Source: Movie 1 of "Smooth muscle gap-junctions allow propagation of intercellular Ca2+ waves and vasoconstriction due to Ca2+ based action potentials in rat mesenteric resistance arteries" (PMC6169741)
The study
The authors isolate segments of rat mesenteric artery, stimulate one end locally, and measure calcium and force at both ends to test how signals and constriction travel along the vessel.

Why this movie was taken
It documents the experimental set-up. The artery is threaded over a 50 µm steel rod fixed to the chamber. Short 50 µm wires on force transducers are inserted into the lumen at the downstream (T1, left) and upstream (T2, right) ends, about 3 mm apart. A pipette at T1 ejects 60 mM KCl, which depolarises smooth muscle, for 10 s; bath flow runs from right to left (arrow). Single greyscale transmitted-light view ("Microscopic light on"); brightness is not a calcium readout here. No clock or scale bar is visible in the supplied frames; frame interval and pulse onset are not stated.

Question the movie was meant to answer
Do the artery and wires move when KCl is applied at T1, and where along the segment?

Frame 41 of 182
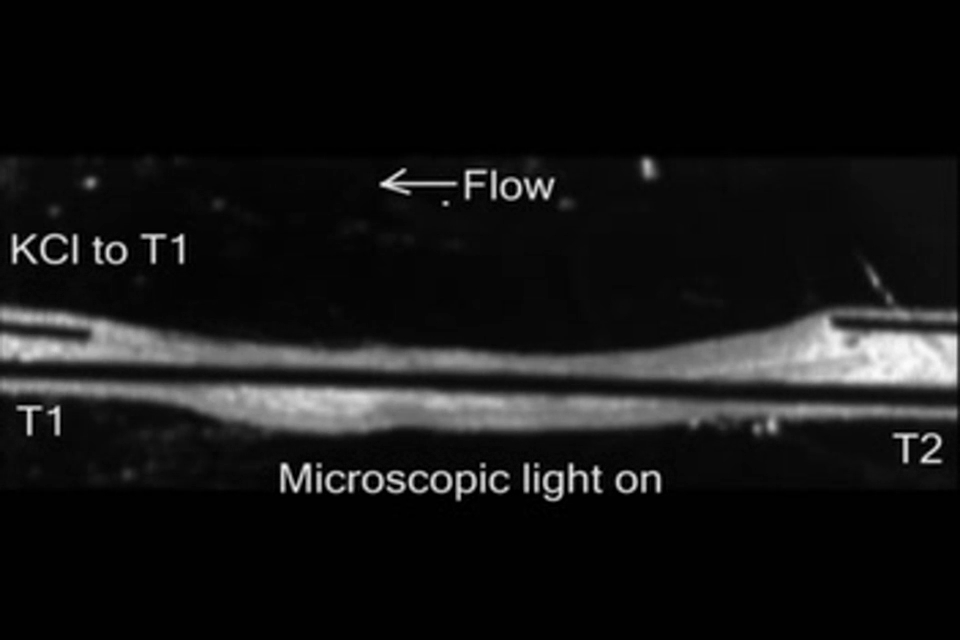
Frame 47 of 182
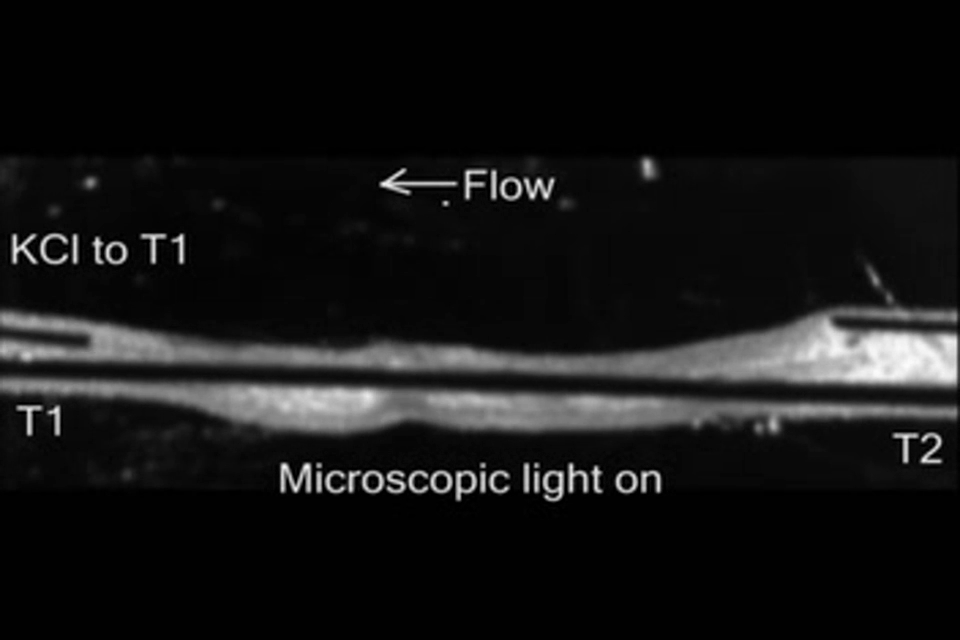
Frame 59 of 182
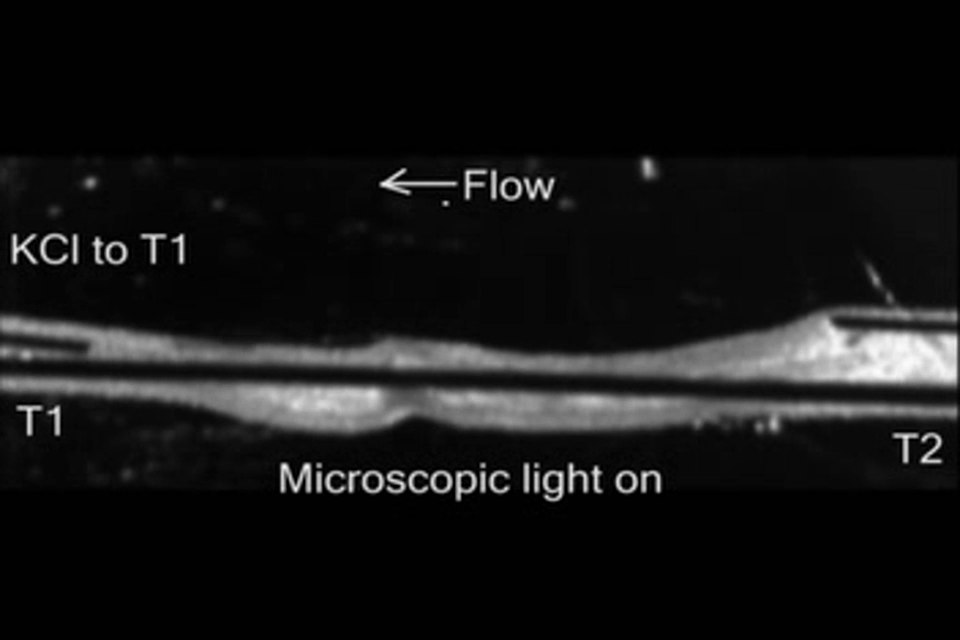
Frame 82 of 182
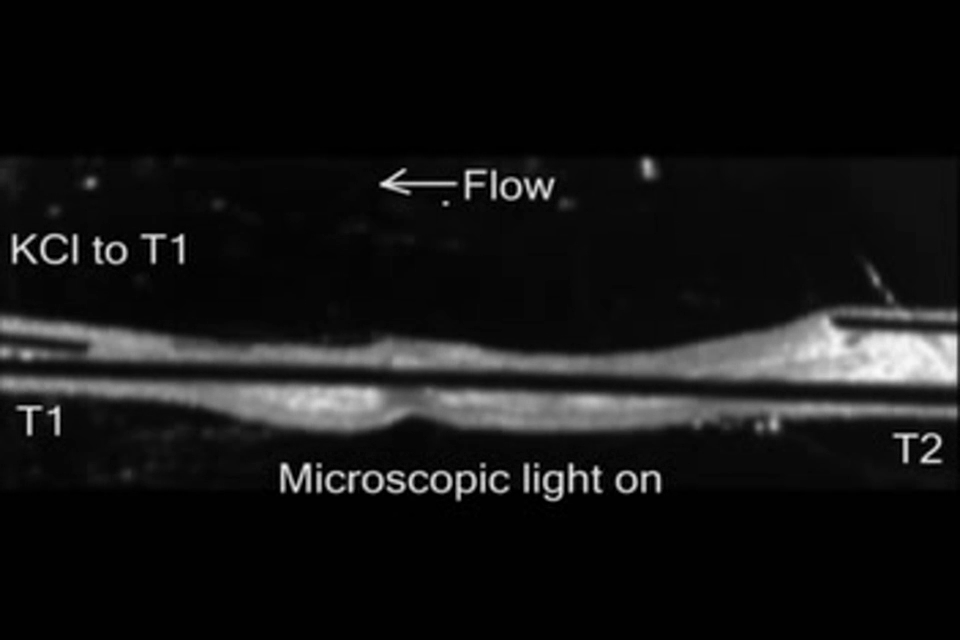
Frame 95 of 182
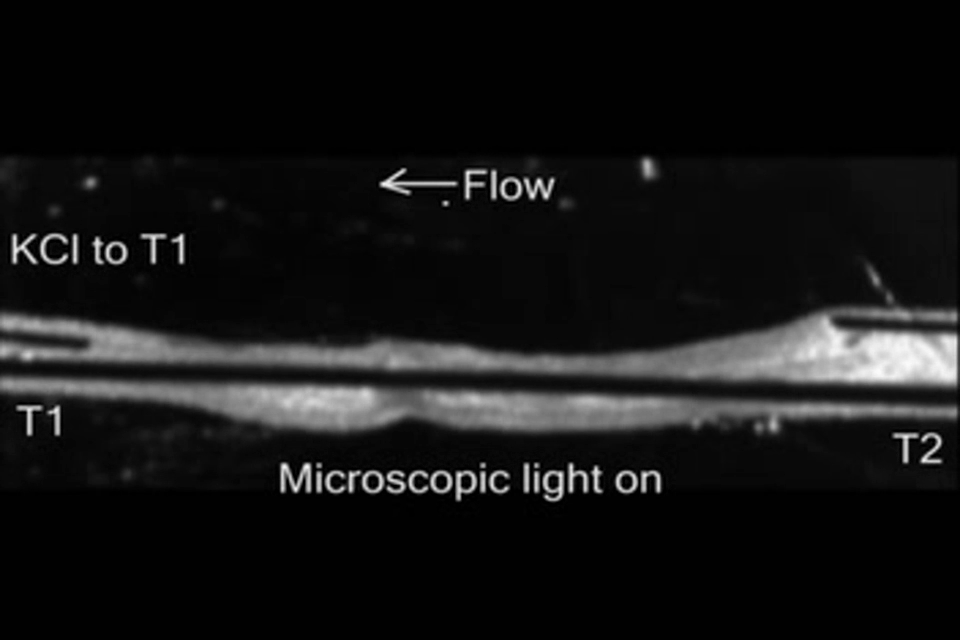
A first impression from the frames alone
A KCl contraction at T1 throws a remote kink into the free wall: a notch on one side and a hump on the other, without ring narrowing. Frames: a shoulder appears at about frame 41, becomes a notch with an opposite hump by frame 47, deepens almost in place to about frame 73, then fades but stays faintly visible at frame 182. It lies beyond the narrowed stretch. On its T1 side the wall flattens against the wire side of the rod and bulges on the other side; at the notch this offset reverses. Inference: the contracting end drives wall along the rod and the tube buckles sideways, perhaps as one turn of a helix seen in projection, possibly at a pre-existing weak point such as a branch stump or adventitial edge. The background describes no mechanical response remote from the stimulated end. In a diameter trace from one edge, this kink would look like a conducted constriction.

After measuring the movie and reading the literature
Squeezing one artery end folds its middle
In one small artery threaded on a rod, contraction of one end pushed the wall along the rod by about half a vessel width and folded it at a slightly bent spot further along, with no clear calcium rise in the folded tissue.

What is missing comes first. No file here measures axial force, shows a vessel held stretched, or gives a second view, so the cause of this fold is inferred. The fold formed in 2 of 3 recordings of a potassium pulse at T1, which is 1 of 2 vessels. The vessel in Movie 2 contracted and bulged but did not fold.

In the vessel that folded, the event is plain. As T1 contracts, a notch on one edge deepens from 2.2 to 15.3 pixels, against a baseline scatter of 0.11, and the opposite edge humps outward. The centre line reverses its sideways offset there by more than the rod moves. Width at the fold falls about 4%, against 19-27% nearer T1. Two details differ from the first description: a shallow dip is present beforehand, and the notch slides about 20 pixels with the tissue.

Movie 3, very probably the same vessel, repeats the fold with calcium dye. Each frame was compared with the resting image. Wall next to the contracting end slides 42-45 pixels toward T2, wall beyond the fold 20 or less, and wall at T2 about 5. The stretch across the fold shortens by up to 23 pixels, and notch depth follows this up and down. Both edges shorten, the notch side apparently more. The folded tissue itself shows no fluorescence rise, at 0.92-0.99 of rest, while T1 rises fourfold. However, fluorescence on the T1 flank rises to 1.2, which may be overlapping wall but could hide a small calcium signal.

I conclude that slack wall was compressed lengthwise and bent at a weak or already bent place, about 80% likely for this vessel. That the contracting piece pushes by lengthening or slipping is untested. A snag on the rod may choose the site.

Movie 6 is the same vessel by wall texture and begins with an 18-pixel kink, which becomes shallower when the whole vessel contracts. Persistence across recordings is therefore only a lead. A different vessel in Movie 5 bends sideways by about 15 pixels during a whole-length wave, a related event but not this one.

The source's Fig. 2B shows the notch clearly and Fig. 2A faintly; captions mention only the wires. Figs 1, 2, 5, 6 and the supplement were viewed. Buckling seeded by an imperfection is known theory for pressurised arteries (PMC8414815). What is left is one example driven by active contraction at one end. Its use is practical: in such rigs, set axial stretch and track both edges.

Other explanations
1. Local or conducted constriction at the notch: about 6%. For: 4-8% narrowing; flank fluorescence 1.22-1.26. Against: opposite wall moves outward, adjacent width increases, folded tissue 0.92-0.99.
2. Snag, adhesion or branch stump making the wall pile up: about 12% as the main cause, and likely enough as a reason for the site. For: site fixed in the tissue, dip present at rest. Against: the site slides about 20 px, so it is not pinned to the rod.
3. Rigid rod or stage movement: about 1%. Rod rises 3-4 px; T2 end moves 0-5 px.
4. Pipette jet: about 1%. The fold peaks late and outlasts the pulse.
5. Refraction or focus: under 1%; seen in transmitted light and in fluorescence.

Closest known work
Nearest opened: PMC8414815 (passages), theory and finite elements of arteries bending sideways under lumen pressure and axial tension, with initial curvature used to trigger it. Same: bent buckling seeded by an imperfection. Different: passive and pressure-driven. Left as new: an example in which active contraction of one end apparently supplies the compression and an unstimulated stretch folds, in one vessel.
PMC6221078 (passages): conducted responses in rat mesenteric arteries; conduction believed independent of mechanical signalling; no remote fold in passages read.
PMC13487014 (passages): local KCl with diameters at a distance in human cerebral arteries; no such warning in passages read.
PMC6169741 (opened): source; pictures it without comment.
PMC4309201 (abstract only): stretch tests start from a 'buckled state', so slack arteries bending is ordinary.
PMC7529456 (abstract only): contraction buckles the inner layer of umbilical artery; different.

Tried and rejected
Came out against me or weakened the claim: Movie 2 has no fold (0 of 1 for that vessel); Movie 6's standing kink gets shallower, about 19 to 15 px, when the whole vessel contracts (brightness affects the threshold); one-sided shortening is not clean in Movie 3 (both sides shorten; an earlier texture track at lower x=350 gave only 18.7 px, a check, probably locked on the bright stationary flank of the fold); shortening away from the fold correlates too (r=0.95); no sharp critical load. My first tracker gave poor agreement during recovery (12.9 px shortening left with 5.1 px notch, and a -2 px baseline offset); fixed-reference tracking removed this (8 px and 5.1 px), so my earlier shortening values are withdrawn. Outline match of Movie 1 to Movie 3 is good (lower r=0.79, upper 0.88) but to Movie 6 poor on the lower edge (0.17, where the kink is), so Movie 1's identity is likely rather than proven.
Dropped: active constriction as the main cause; rod motion; a stationary kink; a fold from a smooth wall; the idea that calcium spread in fixed boxes is mostly moving tissue (x=324 supports it, 1.14 to 1.02; x=360 does not, 1.18 to 1.19 at frame 70). Nine literature searches, several off-topic, found no exact match.

